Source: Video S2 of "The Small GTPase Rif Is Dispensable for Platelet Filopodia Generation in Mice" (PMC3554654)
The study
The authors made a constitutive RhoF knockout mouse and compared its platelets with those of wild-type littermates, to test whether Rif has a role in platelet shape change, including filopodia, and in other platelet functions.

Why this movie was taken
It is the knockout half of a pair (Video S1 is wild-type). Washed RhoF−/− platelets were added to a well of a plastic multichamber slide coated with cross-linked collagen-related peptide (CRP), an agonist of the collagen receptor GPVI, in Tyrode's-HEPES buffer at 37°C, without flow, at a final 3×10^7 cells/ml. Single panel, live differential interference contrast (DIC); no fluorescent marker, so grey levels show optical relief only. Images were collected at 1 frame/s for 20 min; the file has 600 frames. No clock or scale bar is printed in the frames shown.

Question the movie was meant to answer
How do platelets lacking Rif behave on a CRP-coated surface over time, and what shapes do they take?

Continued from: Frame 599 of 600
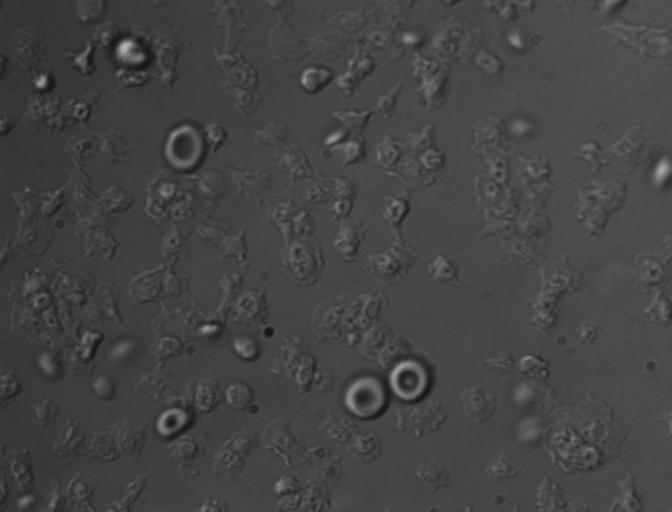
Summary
CRP on the plastic clusters platelet GPVI. In wild-type platelets this signals through Syk and PLCγ2 to calcium release, integrin activation and actin rebuilding. At frame 1, smooth RhoF−/− platelets are still settling. By frame 35, six stationary cells bear filopodia. By frame 113 many have attached and the earliest are flattening. From about frames 189 to 311, newcomers repeatedly turn from smooth to spiky, often within 4–10 file frames, then lose height over tens of frames. A brief edge ruffle appears near frame 207 and small smooth-edged bodies by about 257; several rounded sheets are clear by 365, probably through Rac- and Arp2/3-driven actin. Thin processes become lasting stalks between cells from about frames 189 and 336, and chains form by 425, probably aided by αIIbβ3 and released ADP. By frame 599 most attached cells hold their shape, but the population is mixed: discs, thin stars, ragged clusters and compact cells. Contaminating red cells stay smooth throughout, including an angular one that rolls across the right side. If the file spans the full 20 minutes, each file frame is about 2 s, but this is unsure.

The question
Platelets lacking Rif attach to CRP, make filopodia, flatten and spread, and join into clusters. Filopodia are clear at frames 35, 189 and 285, flattening at 113 and 189, and rounded sheets at 365, 501 and 599. Rif is therefore not essential for filopodia or spreading on this surface. Wild-type platelets in Video S1 pass through the same spiky, flattened and smooth-edged forms, but focus and cell load differ between the two films. The pair therefore answers the question qualitatively and cannot show whether filopodial number, length, speed or final spread area are normal; that needs measurements in replicate mice. Cdc42 is a likely substitute, since its loss inhibits filopodia on CRP [PMC3138762], and other formin regulators remain possible. Thin lamellipodia are hard to resolve in DIC.

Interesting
1. Platelets collect beside attached neighbours, while the centre-right surface stays largely empty. Released ADP, thromboxane and αIIbβ3 may favour capture, but uneven CRP or settling could do the same; one smooth body rolls over a cluster near frames 522–548 and leaves. Confidence: moderate for clustering, low for cause. Test: compare landing positions with a random model, with apyrase, aspirin or an αIIbβ3 blocker, and image labelled CRP.

2. Stalks link some platelets for hundreds of file frames while a body at one end keeps flipping. Two begin as thin, filopodium-like processes that reach a neighbour, and the left-hand one later thickens. They may be membrane tethers or stretched, actin-rich processes. Confidence: high that they persist, moderate on their origin, low on their make-up. Test: label membrane, actin and tubulin, and add blebbistatin or gentle flow.

3. Endpoints differ: at frame 599 a thin star keeps its spikes near rounded sheets, and a small cell at centre-right stays compact. GPVI density, platelet age or late contact could explain this. Confidence: high for the variation, low for cause. Test: track each cell from landing with calcium and GPVI labels, in both genotypes.

